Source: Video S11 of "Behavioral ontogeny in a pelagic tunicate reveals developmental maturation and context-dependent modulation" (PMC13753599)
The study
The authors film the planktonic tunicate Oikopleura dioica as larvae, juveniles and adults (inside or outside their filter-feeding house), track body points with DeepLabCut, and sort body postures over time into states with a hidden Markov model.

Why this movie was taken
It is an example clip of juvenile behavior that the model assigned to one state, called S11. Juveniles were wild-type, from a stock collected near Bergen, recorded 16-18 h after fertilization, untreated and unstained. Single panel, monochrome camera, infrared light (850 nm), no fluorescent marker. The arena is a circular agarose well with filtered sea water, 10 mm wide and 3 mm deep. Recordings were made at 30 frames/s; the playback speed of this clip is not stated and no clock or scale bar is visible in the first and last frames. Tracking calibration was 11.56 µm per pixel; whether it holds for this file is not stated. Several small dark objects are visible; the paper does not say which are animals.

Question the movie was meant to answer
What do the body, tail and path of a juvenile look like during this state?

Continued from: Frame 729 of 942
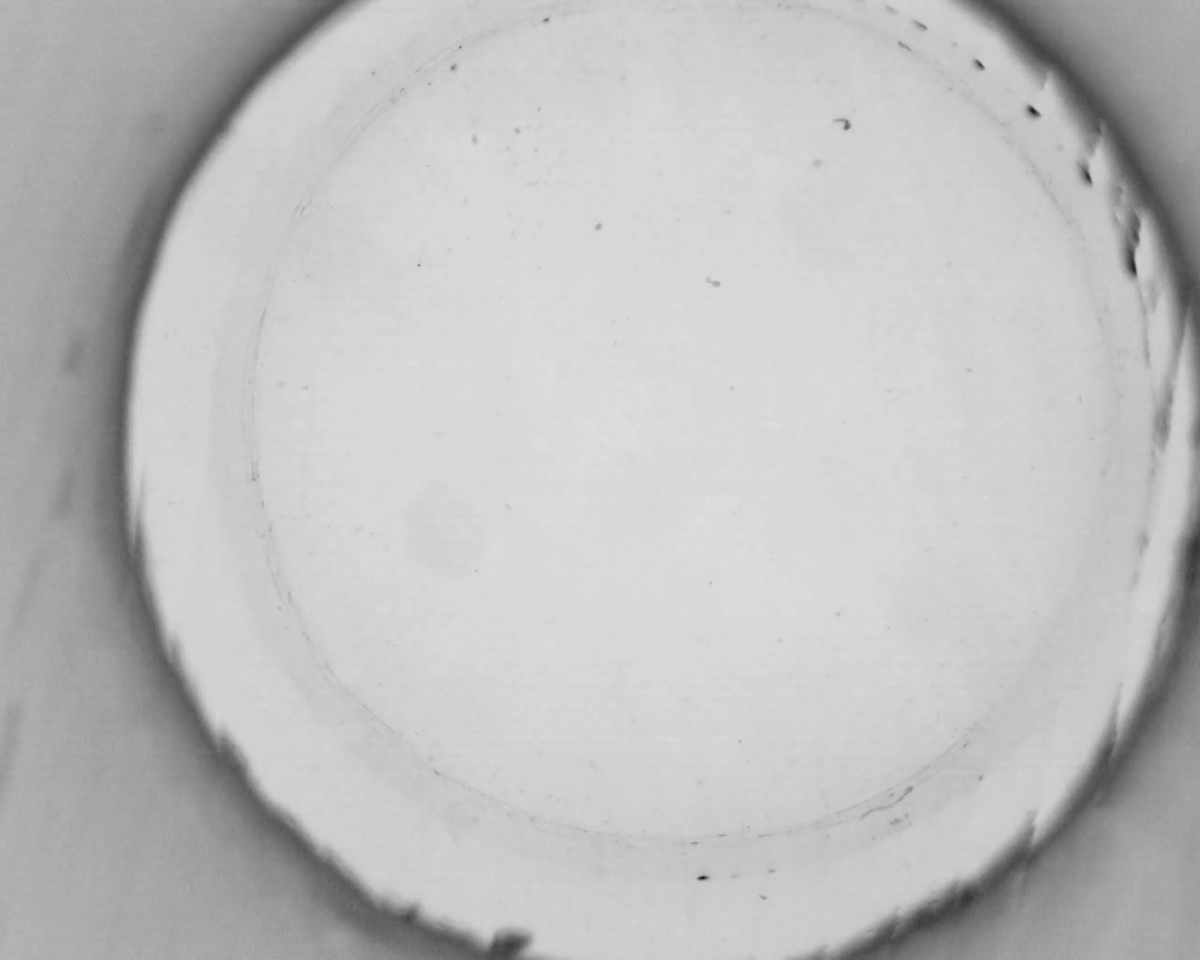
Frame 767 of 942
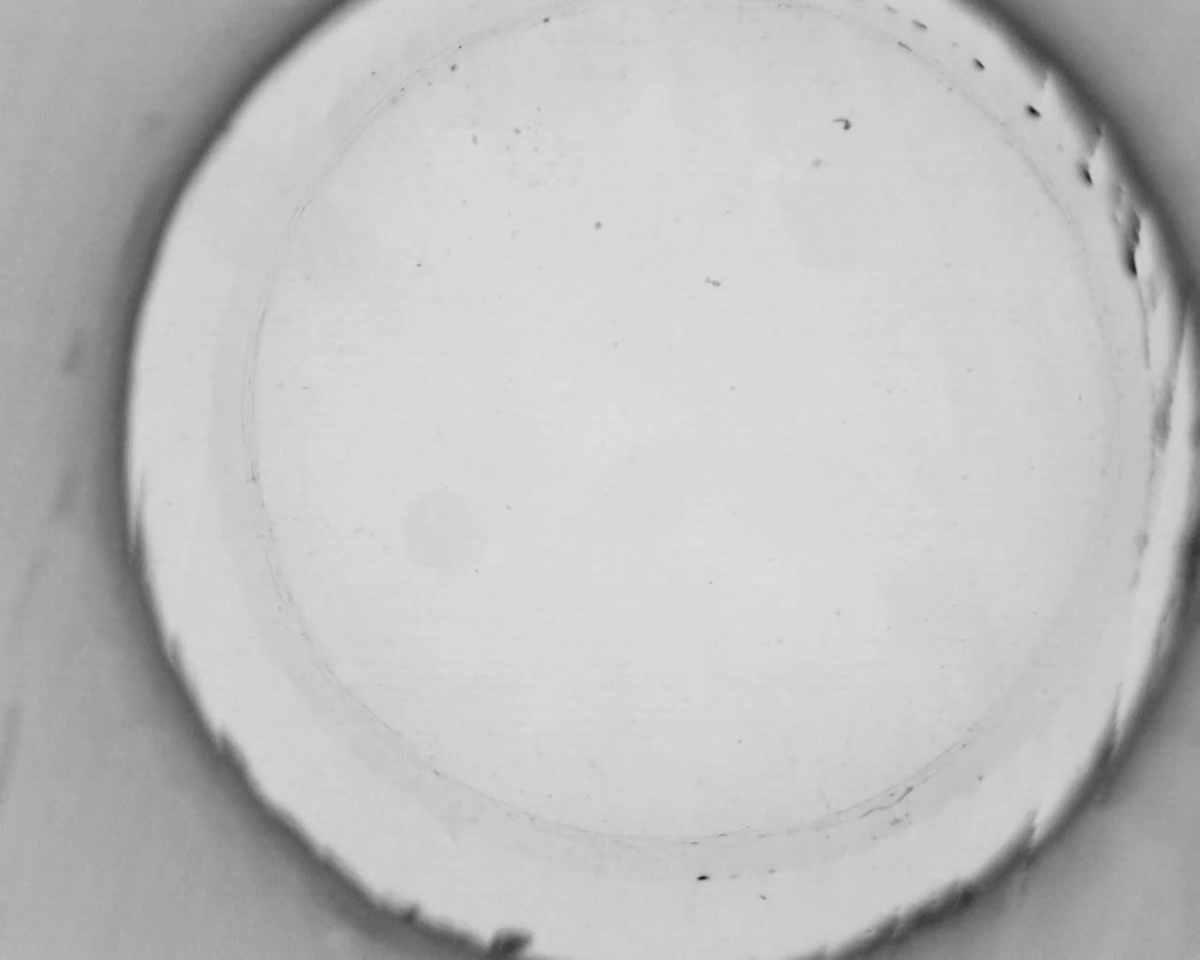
The juvenile again rests without swimming, beating or flicking its tail over this interval (about 1.3 s, to about 25.5 s if playback is at 30 frames/s). Its hooked body holds its bend, orientation and place, and the fainter elongated object stays fixed. The small speck in the upper middle of the well moves by no more than about 10-15 µm, so any flow remains very weak.

The tail motor neurons are probably driving neither alternating contraction nor single flicks, and the curl is most simply passive. Six seconds have passed since the last flick, about the spacing of the first two, so a pause of this length fits the animal's own pattern of rest.

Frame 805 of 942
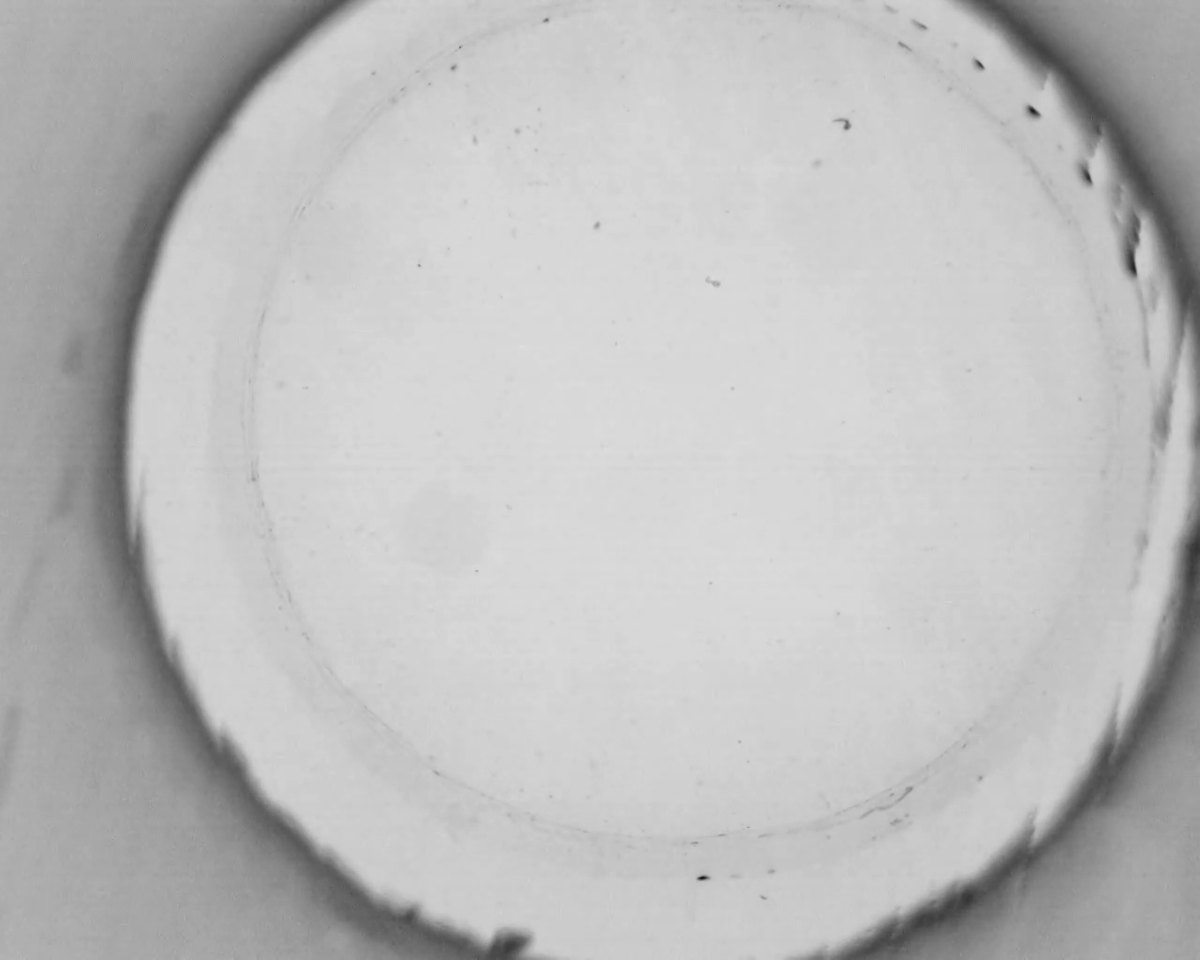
The juvenile stays at rest over this interval (about 1.3 s, to about 26.8 s if playback is at 30 frames/s), with no swimming, tail beat or flick. It keeps its place and bend, the fainter elongated object nearer the centre is fixed, and the small speck in the upper middle of the well shifts by no more than about 10-15 µm, so flow remains very weak.

This is now the longest pause between flicks in the clip, a little over 7 s. The swimming circuit is probably silent and the curl most simply passive, which fits a quiescent S11 interrupted only now and then by a brief contraction.

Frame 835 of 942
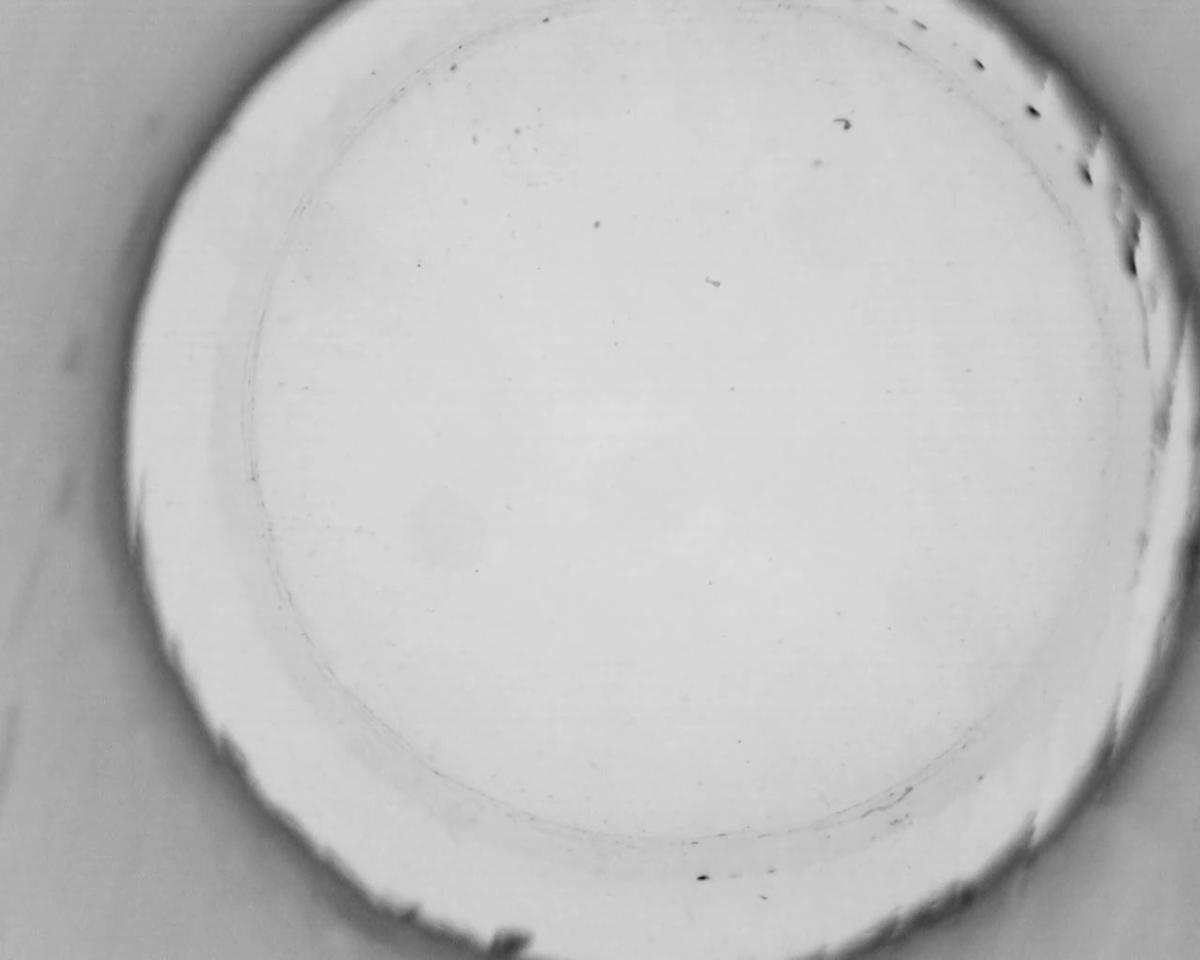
The juvenile shows no flick, tail beat or travel over this interval (about 1 s, to about 27.8 s if playback is at 30 frames/s). It keeps its hooked outline and place, and the small speck in the upper middle of the well shows no clear drift, so neither muscle nor flow is moving anything resolvable.

Its tail motor circuit is probably silent, and a body resting on the agarose needs no muscle work to stay there. Heartbeat and ciliary beating in the pharynx could continue unseen, because they are too fine to resolve at this scale.

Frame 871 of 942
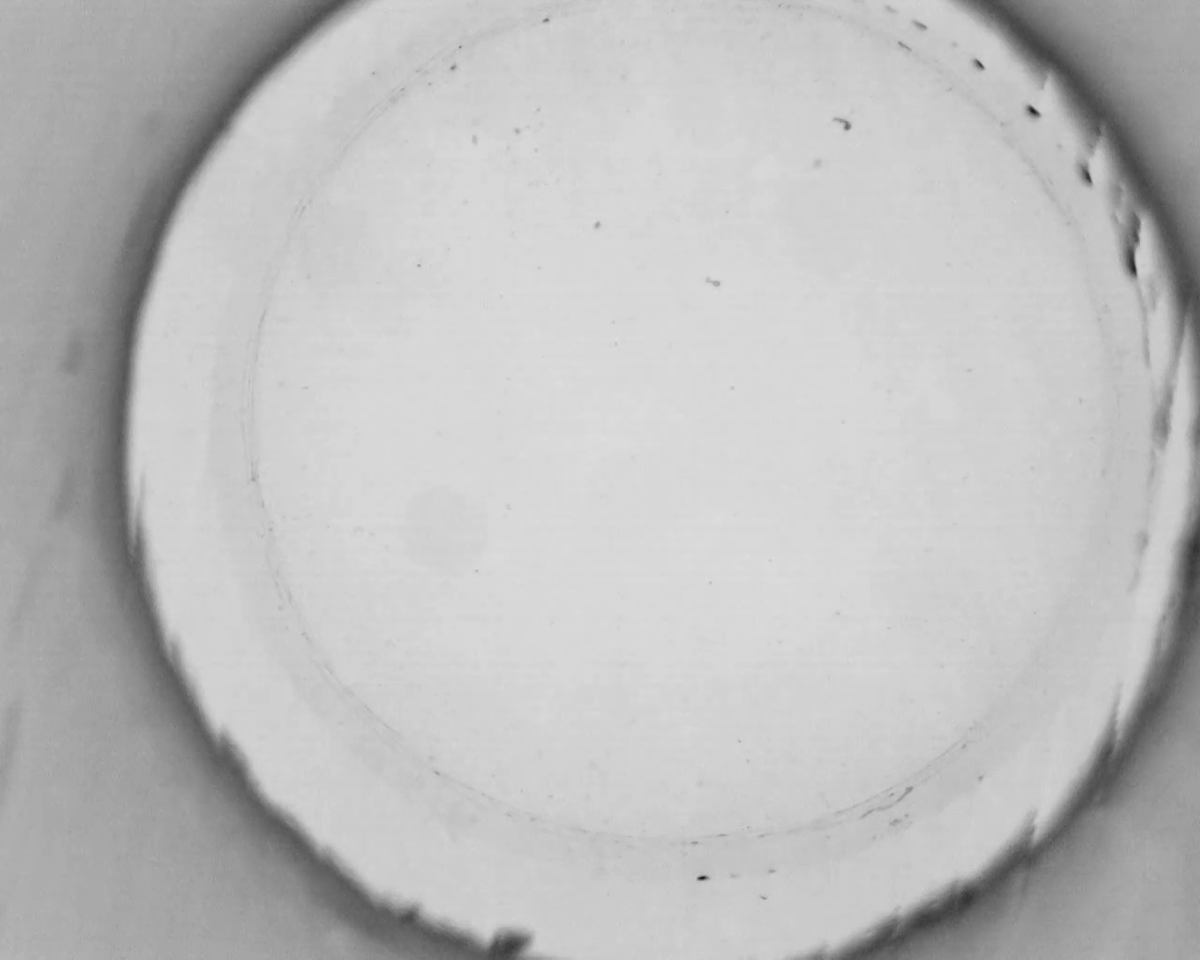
The juvenile flicks its tail at about frame 871 (29 s if playback is at 30 frames/s), and this time the tail opens instead of curling. After resting through the rest of the interval, it swings the tail outward so that the hook straightens by roughly 30 µm at the tip, within 0.07 s, while the trunk stays nearly in place. Fixed objects do not move with it.

The earlier flicks all tightened the hook. An outward swing this fast is better explained by a brief contraction of muscle on the opposite side than by easing of tone, which opened the tail over seconds after the strong curl near frame 490. Both sides of the tail therefore probably remain excitable during rest, although they are not recruited in alternation. The small speck in the upper middle of the well moves by no more than about 10 µm, so flow is not the cause.

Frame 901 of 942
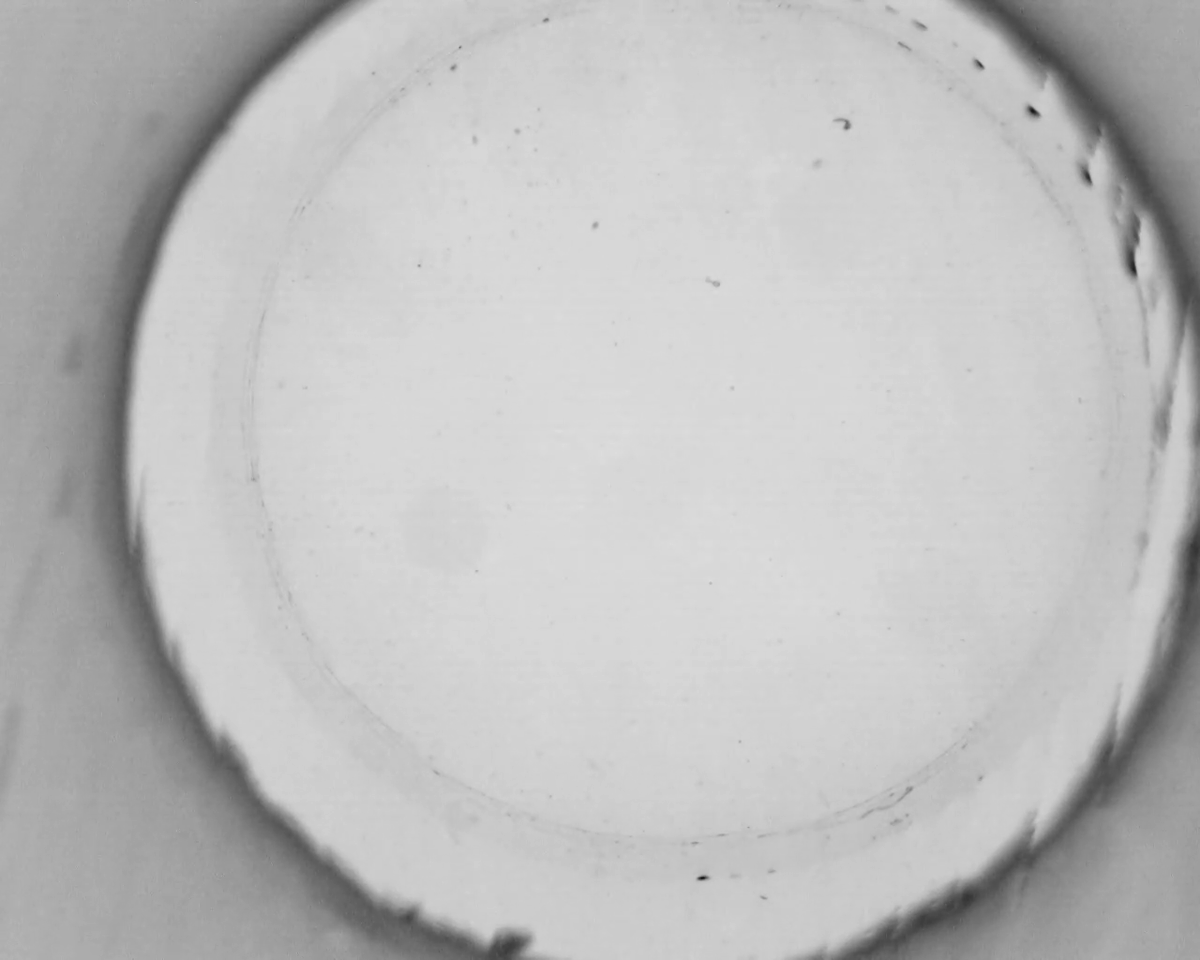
The juvenile returns to its resting hook at once after the outward flick at frame 871 and stays there, with no swimming, to about 30 s if playback is at 30 frames/s. By the next resolvable moment, less than 0.1 s later, the tail has the bend it had before, and it does not tighten further.

So quick a return, with no train of beats, marks the outward flick as a single contraction followed by recoil or a brief opposing pull; the movie cannot tell which. The small speck in the upper middle of the well creeps about 20 µm, so weak flow persists, while the juvenile and the fainter elongated object stay put.

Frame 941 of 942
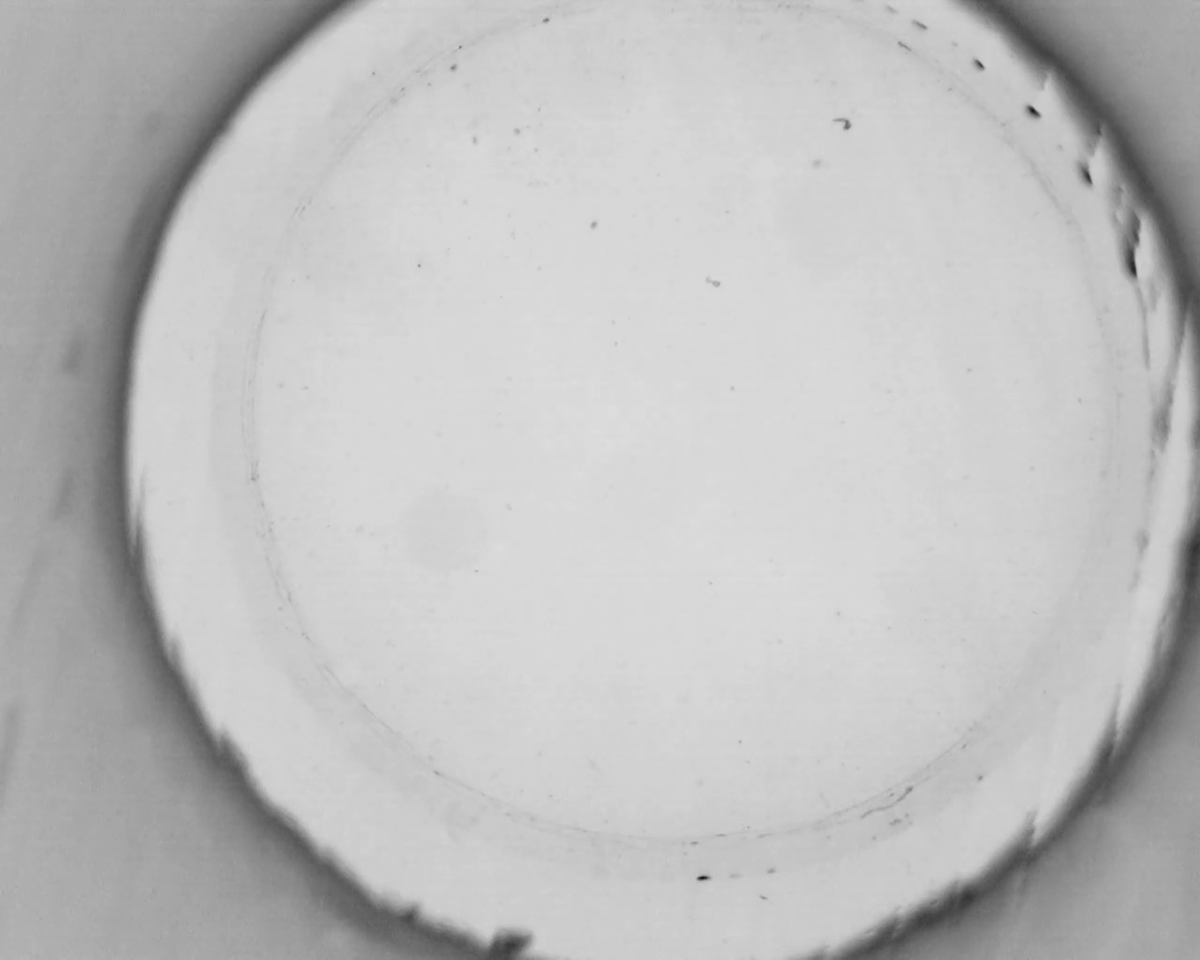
The juvenile ends the clip at rest, with no swimming, beat or flick in the last interval (to about 31 s if playback is at 30 frames/s). Its trunk lies within about 10-15 µm of where it began, and its tail is in the same resting hook. The small speck in the upper middle of the well creeps about 20 µm, which still fits weak flow, and the fainter elongated object stays put.

Over the clip the animal has made only isolated contractions: four brief inward flicks near frames 157, 331, 475 and 585, one strong curl near frame 490, and one brief outward flick at frame 871. S11 in this example is therefore quiescence with a bent tail and almost no path. The muscles on both sides probably stay excitable, while the alternating drive for swimming is absent.

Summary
A juvenile *Oikopleura* has a trunk and a muscular tail. From other work, two bands of muscle along the tail contract alternately to drive swimming (PMC10688231), and one-sided contraction curls it. Here the juvenile, a small hooked body, rests in one place for the whole clip (about 31 s if playback is at 30 frames/s) and never swims. Its tail is not inactive. It makes four brief flicks that tighten the hook, near frames 157, 331, 475 and 585, each drawing the tip in by about 25-35 µm within 0.07 s. Just after the third flick it curls strongly, by about 70 µm in roughly 0.3 s, and relaxes over 2-3 s. At frame 871 one flick opens the hook instead. Fixed objects do not move at these moments, so the contractions are the animal's own. Another clip of the same well shows the same body curling its tail nearly into a ring, which confirms that it is alive. A separate speck drifts about 280 µm, turning as it goes, and a tinier one near the wall wanders about 100 µm in another direction. Both fit weak, uneven flow.

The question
During this example of S11 the juvenile's trunk stays put, its tail is held in a hook, and its path is almost zero: the trunk shifts by about 20 µm in the strongest curl and comes back to within 10-15 µm of its start. Frames 1, 237, 767 and 941 show the resting posture. Frames 157, 331, 475 and 585 show the inward flicks, frames 491-503 the strong curl, and frame 871 the outward flick. S11 here is quiescence with a bent tail, broken by isolated contractions 0.5 to 9.5 s apart. One animal in one clip cannot show how typical this is. The visible body is about 300-350 µm along its curve, shorter than a stretched animal in what is probably another juvenile clip (about 420-460 µm), so the tail is probably foreshortened or too faint at its tip. Flicks shorter than about 0.07 s could have been missed.

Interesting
1. The flicks are single bends, nearly all toward the same side. Brief bursts in the motor neurons of one side would explain them (moderate confidence). In larvae of another tunicate, *Ciona*, activating a motor neuron on one side makes only that side contract, and one-sided flicks occur before swimming starts (PMC9880257). The outward flick at frame 871 suggests that the other side is excitable too. High-speed filming with calcium imaging of the motor neurons and muscle would test this.

2. The strong curl forms in about 0.3 s but takes 2-3 s to open, while small flicks are mostly undone in a fraction of a second. Waning muscle tone is a likelier cause of the slow opening than drag or a stiff notochord alone (moderate confidence). Recording muscle activity during the opening, or relaxing the muscle with a drug, would separate these.

3. In the other clip of the same well, the same animal makes three strong curls in about 11 s, against one in about 31 s here. The model may therefore be separating states of one resting animal by how hard and how often it curls (low confidence, because the state shown in that clip is inferred only from file order). Comparing curl size and rate across all bouts of each state would test it.

4. The animal contracts without travelling. At this small size, one bend made and unmade should give little net thrust, and the trunk may also rest on the agarose, since it does not share the speck's drift (moderate confidence for the first, low for the second). Side-view filming would show whether it touches the floor.

